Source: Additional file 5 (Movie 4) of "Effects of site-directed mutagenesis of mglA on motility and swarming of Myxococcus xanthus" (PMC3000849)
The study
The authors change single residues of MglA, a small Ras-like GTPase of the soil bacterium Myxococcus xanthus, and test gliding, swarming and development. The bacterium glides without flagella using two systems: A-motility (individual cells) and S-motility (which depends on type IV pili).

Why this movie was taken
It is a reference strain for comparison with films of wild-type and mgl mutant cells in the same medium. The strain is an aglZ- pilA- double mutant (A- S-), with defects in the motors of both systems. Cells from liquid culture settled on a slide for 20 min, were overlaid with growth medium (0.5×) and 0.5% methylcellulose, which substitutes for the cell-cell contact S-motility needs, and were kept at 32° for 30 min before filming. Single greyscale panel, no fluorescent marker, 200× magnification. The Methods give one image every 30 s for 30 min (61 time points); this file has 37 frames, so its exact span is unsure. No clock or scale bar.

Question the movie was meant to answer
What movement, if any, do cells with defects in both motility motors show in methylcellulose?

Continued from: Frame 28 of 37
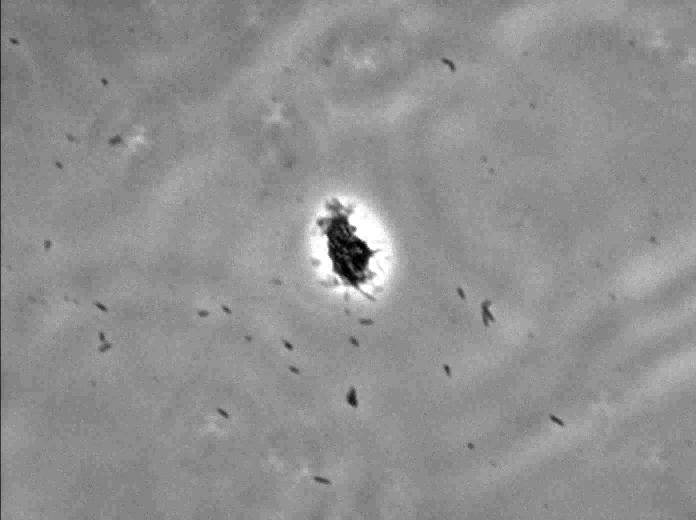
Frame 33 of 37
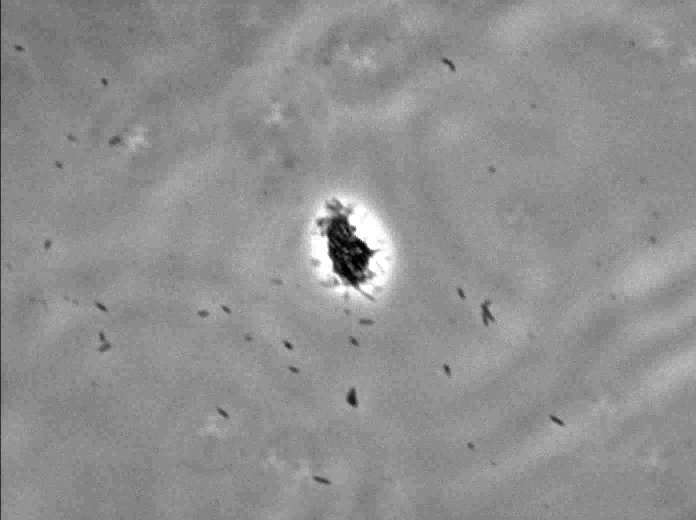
The isolated far-corner rod keeps creeping in one direction, by about one cell length, without a reversal. Above the clump, the small moving body reaches the stationary one over the first three or so images, and by the end the two are superimposed as a single darker spot. They may have met or simply overlap in view, so this need not be adhesion.

The body and the rod now follow nearly parallel paths despite lying far apart, which strengthens the case for a slow current carrying loosely held objects. The rod's path has turned closer to its long axis but still lies about 30 degrees off it. Leftover gliding without AglZ is therefore less likely, though not excluded. Most settled rods also lean in roughly the direction of this drift, which could mean that a similar flow lined them up before they stuck.

The other double mutant rods, the V-shaped group and the clump's fringe stay in place, and so does the thin streak beside the clump. Loss of both systems still leaves no convincing self-propelled movement.

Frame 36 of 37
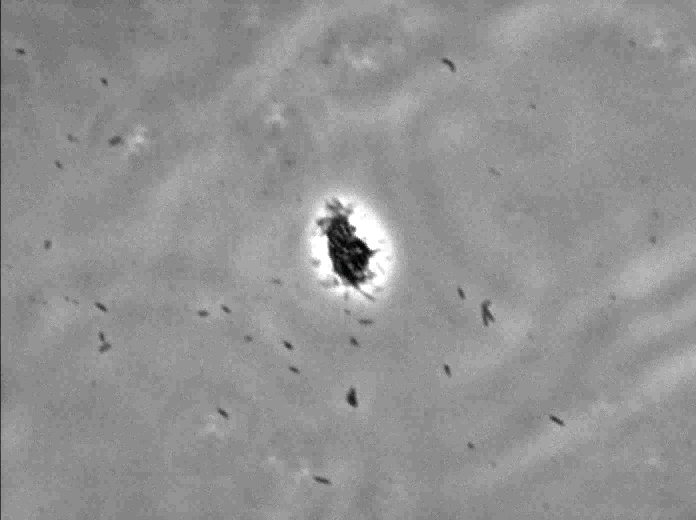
The isolated far-corner rod keeps creeping, by roughly half of its length in the same direction, with no reversal. The dark spot above the clump becomes paler and more elongated, and its extra length now points onward, on the side the moving body was heading for, while the stationary body's place stays occupied. The simplest reading is that the moving body has drifted past the stationary one without being held there, although the two cannot be told apart while they overlap. That would argue against firm adhesion between them, and it needs no motor.

The other double mutant rods, the V-shaped group and the clump's fringe stay in place. Near the end of the file, about seventeen and a half minutes in if images are 30 s apart, the cells still show no clear pole-first travel. For the mglA strains, slow, one-way creep alone should therefore not be counted as gliding: at 1-2 µm per minute it could pass the 1 µm per minute cutoff for motile cells used in other work (PMC3016331).

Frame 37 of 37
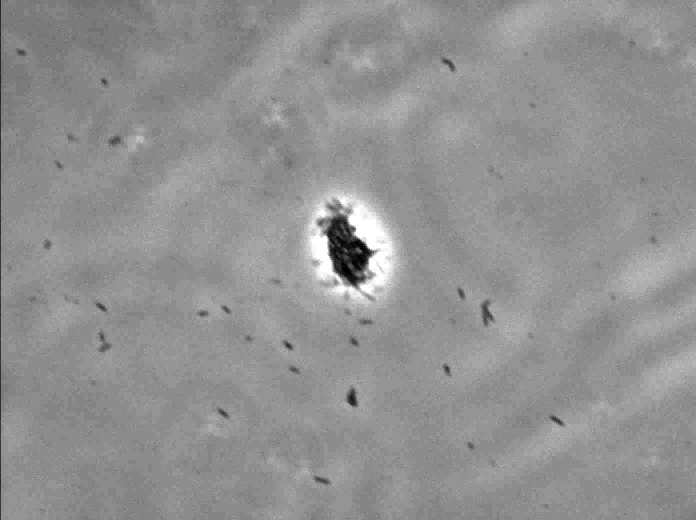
The double mutant cells end the film as they began, with no convincing self-propulsion. The single rods, the V-shaped group and the rods fringing the clump hold their places and axes. The rod at the field's far corner makes one more small step in its usual direction, close to its average pace, so nothing suggests it has stopped.

The elongated spot above the clump now resolves into two small bodies, one where the stationary body has always been and the other about a rod's length beyond it. The moving body has thus most likely drifted past, and any contact did not hold it. A loose object passing a stuck one is what a slow current would produce.

With no pilin to build pili and no AglZ to support gliding, the cells probably remain held by their surface, while a few loose ones drift passively. Over roughly 18 minutes, if images are 30 s apart, that is the baseline for the mglA strains: sustained pole-first travel or reversals would indicate motor activity beyond it.

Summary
Myxococcus glides by retracting type IV pili (S-motility) or by pushing through gliding complexes along the cell body (A-motility). MglA helps set direction for both. This strain lacks pilin and AglZ, so neither system should work normally. Times assume 30 s per frame.

From frame 1 to frame 37 (0 to about 18 min), almost all cells stayed where they had settled. The single rods, V-shaped group, compact cluster and clump fringe kept their positions and axes to within a few hundredths of a cell length, probably held by their surface.

Two objects moved throughout. The far-corner rod crept one way for six to seven of its own lengths, about a fifth of a length per image, with no visible reversal. It travelled obliquely: nearly broadside at first, then 30-60 degrees off its long axis. A small faint body above the clump took a nearly straight path toward the V-shaped group, reached a stationary body at about frames 31-33 (15-16 min) and by frame 37 lay beyond it. Slow drift of loosely attached objects is the simplest explanation, but is not proven.

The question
The movie answers it largely. Cells defective in both systems show essentially no self-driven movement in methylcellulose: the population at frame 37 nearly matches frame 1, and no cell is seen to leave the clump or reverse. About 95% of the area covered by cells is still covered ten images later; in the wild-type film the corresponding figure, corrected for chance overlap, is about 12%, and in the ΔmglBA and T26N films about 44% and 62%. The corner rod prevents a claim of complete immobility. Its sideways travel and the similar heading of the small body favour drift, yet leftover gliding is possible. The film alone cannot separate the two defects. In other work, with different strains and 1% methylcellulose, ΔaglZ cells still moved while ΔpilA and ΔaglZ ΔpilA cells lost rapid movement (PMC3016331), so the missing pilin is probably the main cause. The uncertain timing, low resolution and lack of flow markers limit the rest.

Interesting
First, the corner rod's path is sustained, bends slightly and runs across its long axis. It could be following a curved local current, or gliding weakly without AglZ while being pushed sideways. Its motion is clear; passive drift is likely. Tracer beads, killed cells, and deletion of the gliding motor gene aglQ would separate these.

Second, most settled rods lean the same way, roughly the direction in which the two moving objects end up travelling. Flow during settling or overlaying may have lined them up before they stuck, and a weaker flow may persist. The alignment is clear; its cause is a guess. Tracking beads while the overlay is added, and rotating the slide, would test this.

Third, cells remain packed in a clump whose outline and fringe hold, while the streaks inside change slowly, perhaps as the pile settles. Reports differ on whether pilA mutants make exopolysaccharide: several were negative (PMC4319316), but a ΔaglZ ΔpilA strain scored positive (PMC3016331). Polysaccharide or another adhesin may hold the clump. The persistence is clear; the cause is a guess. Polysaccharide staining, mutants unable to make it, and counts of clumps across many fields would test this.

